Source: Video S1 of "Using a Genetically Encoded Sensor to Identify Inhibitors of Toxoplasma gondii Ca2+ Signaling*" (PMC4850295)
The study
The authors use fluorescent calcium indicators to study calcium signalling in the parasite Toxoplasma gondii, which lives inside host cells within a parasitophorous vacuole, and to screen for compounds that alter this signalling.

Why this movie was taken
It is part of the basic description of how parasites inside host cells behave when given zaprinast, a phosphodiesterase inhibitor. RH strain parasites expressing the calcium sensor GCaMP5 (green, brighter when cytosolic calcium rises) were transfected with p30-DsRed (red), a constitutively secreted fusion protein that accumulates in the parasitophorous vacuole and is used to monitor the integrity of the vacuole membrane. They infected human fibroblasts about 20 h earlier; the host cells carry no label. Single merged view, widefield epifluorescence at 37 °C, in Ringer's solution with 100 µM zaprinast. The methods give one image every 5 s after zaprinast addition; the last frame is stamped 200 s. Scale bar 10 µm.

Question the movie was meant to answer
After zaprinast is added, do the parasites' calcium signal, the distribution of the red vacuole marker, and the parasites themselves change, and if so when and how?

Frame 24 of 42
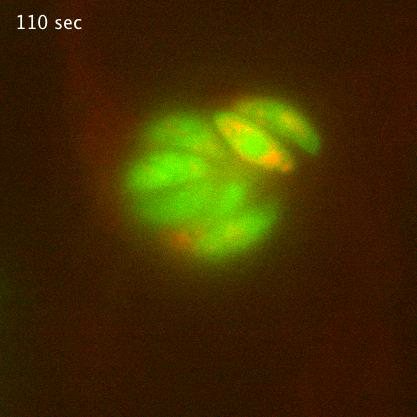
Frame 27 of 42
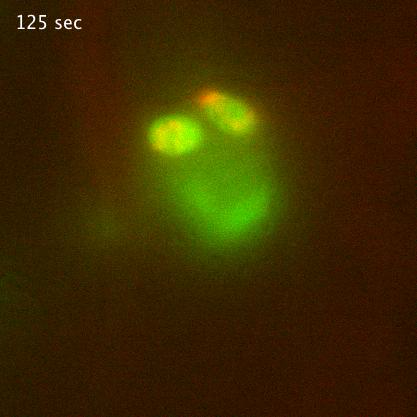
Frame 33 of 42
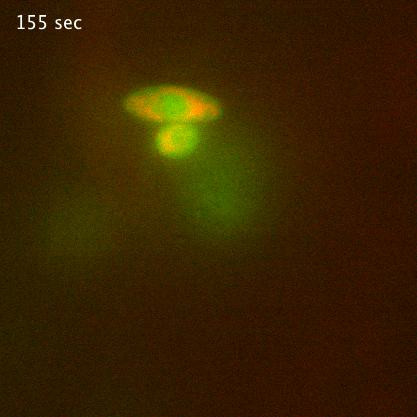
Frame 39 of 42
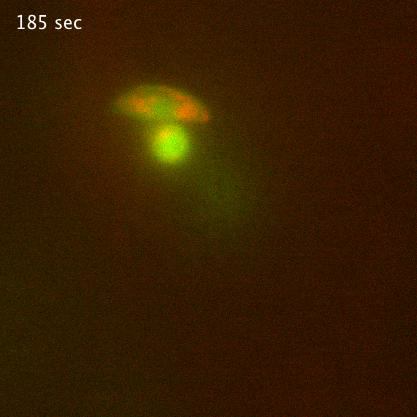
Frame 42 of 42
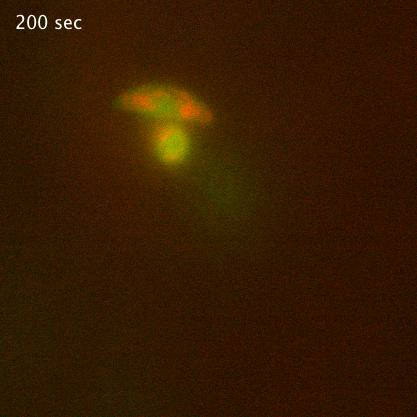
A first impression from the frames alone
Only about half of the clone carries internal p30-DsRed, split by position in the rosette. Once vacuolar DsRed drains (frames 22-23), four neighbouring parasites keep clear DsRed patches around the nucleus and the other four are nearly free of it apart from small spots. The same split shows faintly from frame 1, where one half's bodies overlap strongly with DsRed and the other half's do not. The notes treat retained DsRed as general secretory-pathway protein. A 4:4 split of adjacent cells would fit one first-division daughter lineage inheriting or expressing the transgene, for example if transfection was transient, with that lineage supplying the shared vacuole. The split is seen; the lineage explanation is inference, and the background does not say whether transfection was stable.

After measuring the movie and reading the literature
Only half the vacuole's parasites visibly carry the marker
In one vacuole of eight parasites, four neighbours clearly hold the red secreted marker inside their bodies and the other four hold little or none; the likely but untested reason is that the marker plasmid was introduced transiently and passed on by only one of the first two daughters.

The decisive tests of cause, a DNA or lineage marker, z-stacks, more vacuoles and a stable line, cannot be run on this file. What can be counted is 4 of 8 parasites with clear internal DsRed and 4 of 8 with little or none, in one vacuole.

When the vacuole's red marker drains at 100-105 s, the right-hand four keep it in patches around a dark nucleus. At frame 23 they read 94-122 above background and the left-hand four 43-57. Each right cell is about 40 units brighter than its own surroundings; the left cells match or fall below theirs within 3 units. Shifting the outlines kept the groups apart in 499 of 500 trials. The left cells still hold a few dim spots, and one right cell (R3) has texture as smooth as the left, so 'little' is safer than 'none'.

The split is not made by the drug. With drift corrected, the groups separate in all eight frames tested before drainage, and the right bodies are already red with nucleus-like holes. Focus does not explain it: three left cells are sharper than two right cells, though L4 is the least sharp, and even strong artificial blur leaves the right cells brighter. Green bleed-through does not explain it. After frame 27 only positive cells stay in focus, so the later frames named by the first reader add nothing about the dim half.

The Methods describe transfection with p30-DsRed followed by infection and imaging at about 20 h, with no selection for that plasmid. A plasmid passed on by one of the first two daughters would give four expressing descendants that fill the shared vacuole. I put this at 70%; it is inferred. Unequal expression in genetically equal sisters (15%), two invaders (10%) and depth (5%) remain. DsRed between the left parasites argues against a separate untransfected vacuole; the waist and apparently earlier left drainage argue for it.

Neither other movie carries DsRed. Fig. 1A shows this same vacuole and the split is visible there without comment; Fig. 1B does not plot DsRed per parasite; Figs 6 and 7 have no DsRed.

Uneven transient expression is already reported for Toxoplasma populations (PMC5375643). What is left is a single clear example. That sisters sharing cytosol (PMC5477499) do not share secretory cargo is possible but untested.

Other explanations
1. All eight carry the transgene but differ in expression or secretory load. About 15%. For: dim spots in L1 and L2. Against: the split follows the rosette halves and precedes the calcium rise. Not excluded without a DNA marker.
2. Two invaders, one transfected and one not, in abutting or joined vacuoles. About 10%. For: a waist between the halves; the left lumen seems to drain first (hand-placed fixed points). Against: DsRed fills the lumen between the left cells, unexpected for a separate untransfected vacuole; a local leak on the left also explains drainage order.
3. Optical (ER of left cells out of plane, or lumen overlapping right cells). About 5%. Against: matched edge sharpness for L1-L3, blur test, drained-frame split, red moving with cells. For: L4 is least sharp; no z-stacks.

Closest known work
Nearest: PMC5375643 (opened). It states that transient transfection gave a heterogeneous population expressing chromobody at varying levels. Same: uneven transient expression. Differs: the passages read concern the population, not half of a vacuole.
PMC5477499 (opened): transient GFP exchanges among sisters within about 1 min by FRAP, mitochondrial-matrix SOD2-GFP does not. Same: transient transfection and rosettes. Differs: no secreted cargo, no mosaic.
PMC4223073 (opened): DsRed vacuolar vector backbone in selected clones; stable. PMC9113570 (opened): secreted pHluorin; no mosaic in passages read.
The source's ref. 50 for p30-DsRed was not found or opened. From general knowledge, mosaic vacuoles after transient transfection are familiar to users; no open paper documenting one was found.
Left as new: only this one 4-of-8 example, visible but uncommented in Fig. 1A.

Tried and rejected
Bleed-through; defocus; outline placement (499/500); split created by zaprinast or leakage (present in all eight pre-leak frames tested). Late frames 28-42 as evidence for the dim half: rejected, only positive cells are in focus. A calcium-timing split by half: not claimed; left led at frame 15 (222-230 versus 191-212) but R2 was brightest at frame 14, and green saturates. Red texture as a separator: fails for R3. Frame-13 disc sampling of nucleus versus cytoplasm: inconclusive for R1 and R2. Literature searches for plasmid mosaicism: no direct match.

